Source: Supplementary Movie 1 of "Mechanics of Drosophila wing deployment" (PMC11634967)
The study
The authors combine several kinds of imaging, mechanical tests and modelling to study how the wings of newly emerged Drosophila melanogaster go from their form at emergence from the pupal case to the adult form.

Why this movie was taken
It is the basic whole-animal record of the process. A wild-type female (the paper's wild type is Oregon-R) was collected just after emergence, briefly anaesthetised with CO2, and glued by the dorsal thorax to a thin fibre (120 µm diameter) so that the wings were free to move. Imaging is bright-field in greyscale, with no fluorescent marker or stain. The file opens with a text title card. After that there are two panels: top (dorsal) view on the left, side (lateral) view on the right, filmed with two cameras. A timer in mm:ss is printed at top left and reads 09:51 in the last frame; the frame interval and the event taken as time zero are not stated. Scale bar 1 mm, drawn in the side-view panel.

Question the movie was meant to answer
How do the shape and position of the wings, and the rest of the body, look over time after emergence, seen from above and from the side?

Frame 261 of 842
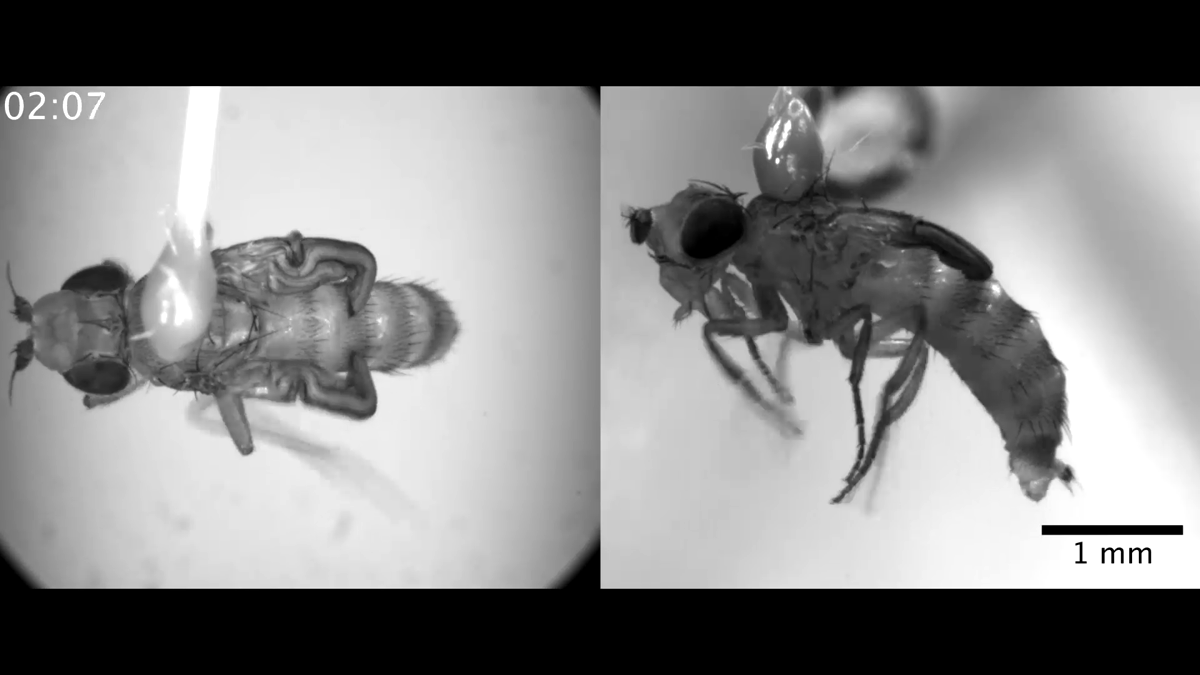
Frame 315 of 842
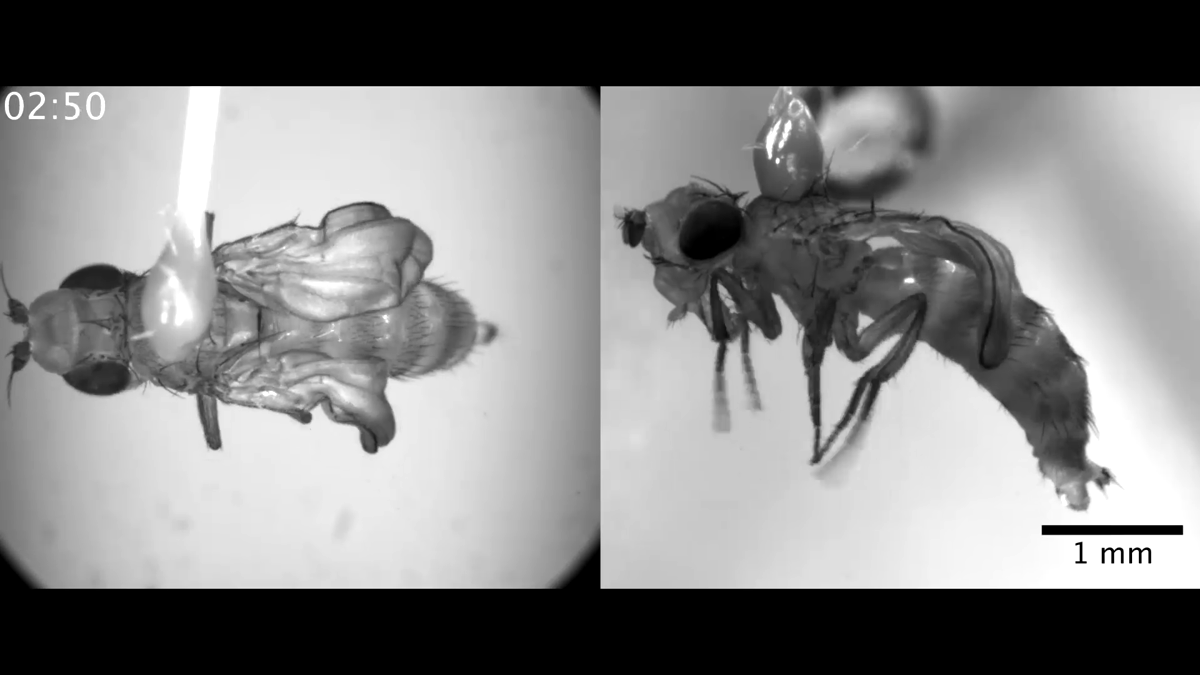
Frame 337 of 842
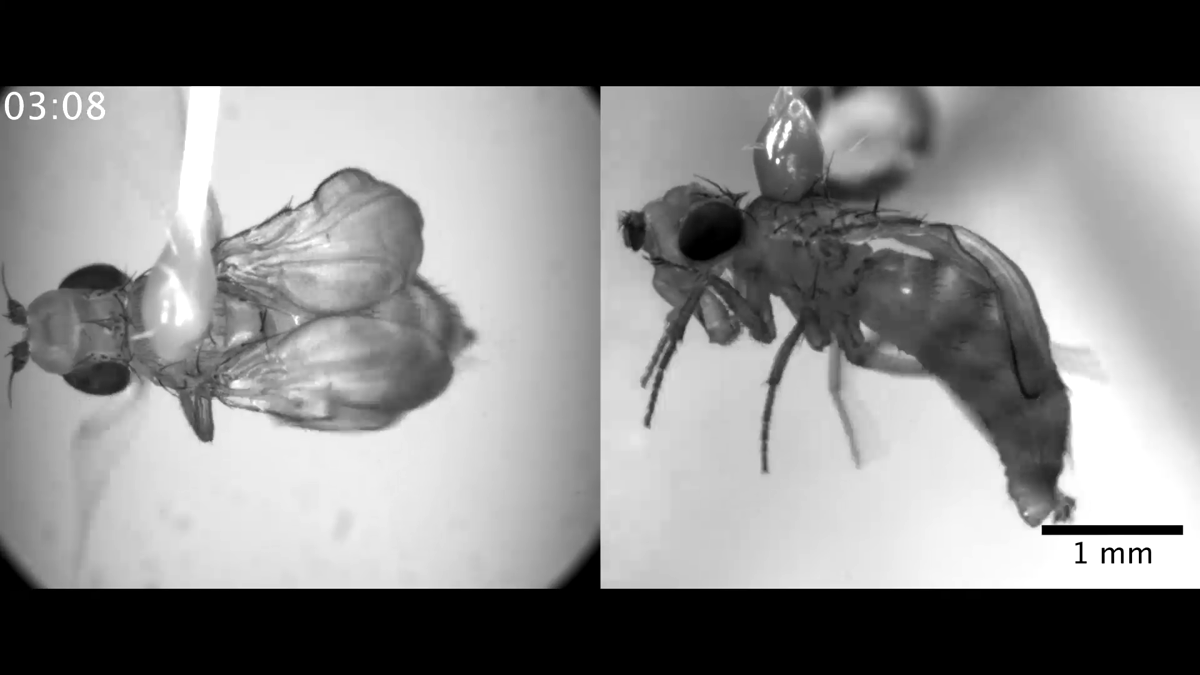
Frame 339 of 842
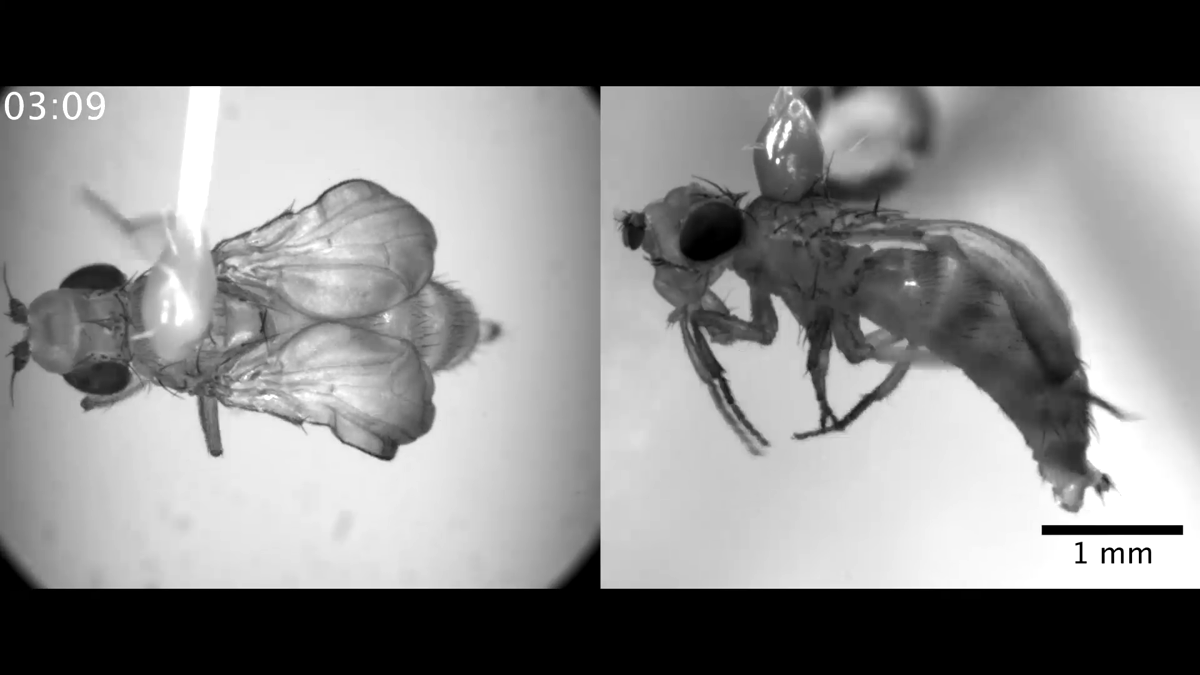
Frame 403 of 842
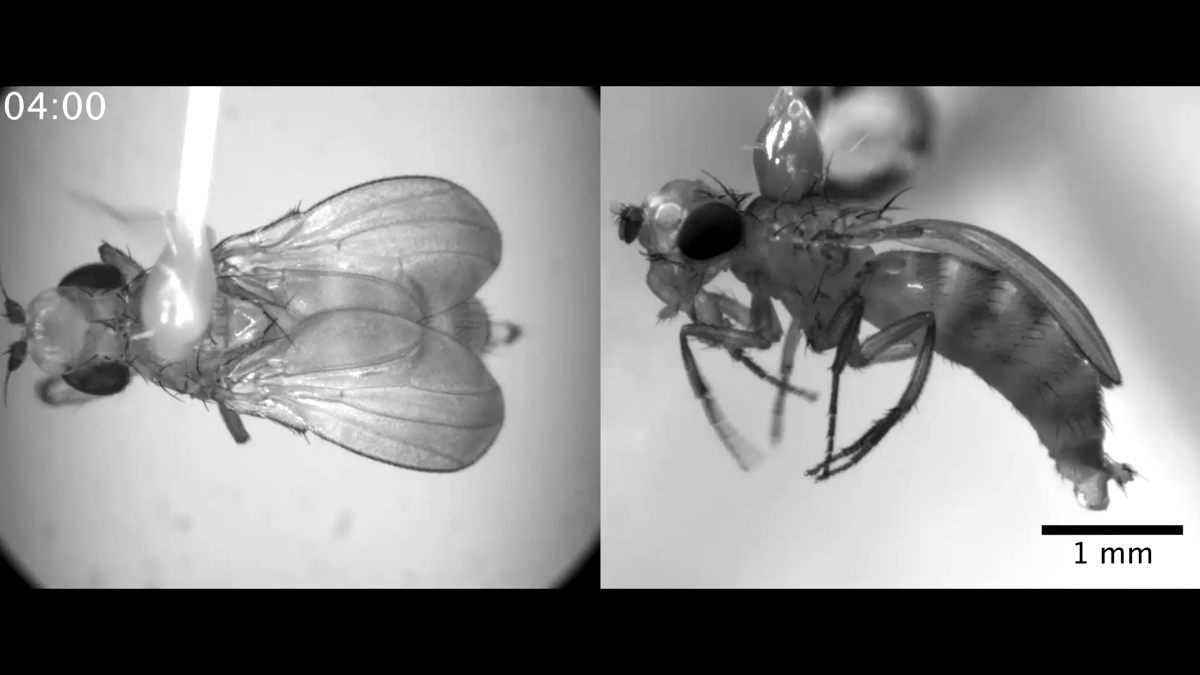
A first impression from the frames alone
Several wing-opening steps coincide with hind-leg strokes, as if legs release folds that pressure has loaded. Seen: the wings hold nearly still, then jump within a few seconds, and several jumps come with a hind leg on or behind a blade (about 02:23, 02:28, 02:45-02:47, 03:36-03:41, 04:26). One clear step, the left wing at 02:56-02:58, shows no leg. Established: deployment is driven by haemolymph pressure, and in this study large folds open under very little force. Inference: pressure may load caught folds while grooming strokes release them, which would make deployment partly behavioural. Legs move often, so chance coincidence is a real alternative, and the two panels may not be exactly synchronous.

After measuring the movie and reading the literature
Hind legs often touch unfolding fly wings
In one newly emerged fruit fly the folded wings opened in about seven small jumps, four of them with a hind leg on or beside the jumping wing and three without, which is too few to say whether legs help the wings open.

The tests that would decide this, removing or restraining hind legs and filming at high speed, cannot be run on these files. What follows is about coincidence, not cause.

A newly emerged fly opens its wings by raising its blood pressure. The first reader saw wings open in jumps, often with a hind leg on a wing. The jumps are real. The right wing nearly stops at frames 295-303, then changes at 305 and most strongly at 309-313. Of seven fold steps that I scored by eye, four have a leg on or beside the stepping wing (287, 289-293, 309-313, 335-339) and three do not (281, 305, 325). The later examples, 03:36-03:41 and 04:26, are mainly blades pushed about.

Chance is hard to exclude. Leg motion is above threshold in 86% of kept frames of the main fly. A shift test is nominally positive for the right wing (p 0.023, the smallest value that test could give) and null for the left (p 0.43); over a longer window that includes blade displacement both are positive (p 0.011). The right wing's correlation is highest when the leg moves one frame after the wing, which does not favour release by legs.

Other flies give a mixed answer. Six flies were tested: three are nominally positive (main fly, female 2, male 1) and three null (female 3, males 2 and 3). Yet by eye it is female 3 that shows leg-then-step pairs, and female 2 that opens gradually with legs rarely on the wings. Eye and test disagree, so neither should carry the claim.

One dead fly inflated at 15 kPa unfolds both wings, one starting roughly nine minutes after the other. Pressure is therefore sufficient and asymmetry needs no behaviour. But it is a single animal, sampled every 8 s, opening slowly at about six times the living pressure (Fig. 1d), so it does not show leg-free jumps. The three untouched steps in the main fly are the only direct case of those.

My reading is that pressure opens the wing and legs are mostly incidental (55%); that legs trip some loaded folds in some flies remains open (about a quarter). I found no account of leg contact in the parts of the paper and supplements I opened, nor in my searches. Several supplementary figures, part of the SI and the classical literature were not seen.

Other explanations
Probabilities are exclusive, with the best explanation at 55% (chance overlap is part of it: leg motion is above threshold in 71-96% of kept frames in 5 of 6 flies and 43% in male 1).
1. Leg strokes release pressure-loaded folds: 25%. For: 4 of 7 steps; 3 of 6 flies nominally positive; in female 3, leg at 285 then tip open at 287, leg at 299 then step at 301, leg at wing edge at 317 beside a large step. Against: 3 of 7 steps without contact; left wing null in the unfolding windows (p 0.31-0.43); main-fly lag peak at 0 to +1; female 3 test p 0.67 with leg peak after the wing change (+1 to +3); males 2 and 3 p 0.61 and 0.57.
2. Reverse cause (wing movement draws leg strokes) or common cause (struggling or muscle pulses move both): 15% together. For: leg-after-wing lags in the main fly and female 3; abdomen moves during some events (365-381). Against: abdomen change is low during 309-313. Order cannot be resolved at this sampling.
3. Displacement mistaken for opening explains the whole pattern: 5%. It is shown for 371-379 and 429-435, but 309-313 persists.

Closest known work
Nearest opened: PMC11634967 (source, by keyword and two figures): same movies, pressure-driven deployment and dead-fly inflation; what is left is leg contact at some fold steps, seen in one fly closely and one more by eye. PMC6936260 (opened by keyword): abdominal contraction drives Drosophila wing extension; no leg role in passages returned. PMC10113369 (opened by keyword): cicada wings unfold by haemolymph; no leg contact in passages returned. Not opened, abstract or opening only: PMC6739809 (locust hind-leg scratches aimed at wings after moulting), PMC2942807 (bursicon), PMC4013611 and PMC4979654 (hydraulic unfolding of beetle wings). Older blowfly and Drosophila descriptions may report leg strokes on expanding wings; this is a lead from memory, unchecked.

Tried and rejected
Corrected on checking: I had said strokes at frames 255-261 did not open the wings. The right-wing silhouette in fact rises by roughly 1,200 px around 251-257 (read from the plot), and I did not inspect those frames one by one, so this is no evidence against legs. I had also dismissed male 1 (p 0.033) for brightness flashes at 285-315; its test window (360-430) lies after them, so it stands as a nominal positive, at the smallest p its shifts allow; its legs were not inspected frame by frame.
Rejected measures: silhouette area after frame 371 (wing position dominates); its difference plot (integer overflow); the first leg index, which included the wing's own change, replaced in a check. Female 2's whole-box index includes abdomen and shows no large jump (max/median 1.6), though its test is positive. Males 2 and 3 were viewed only about every second or third kept frame. Movie 5 holds each image for 12-13 frames; Curly at 4 s per frame was not scored.

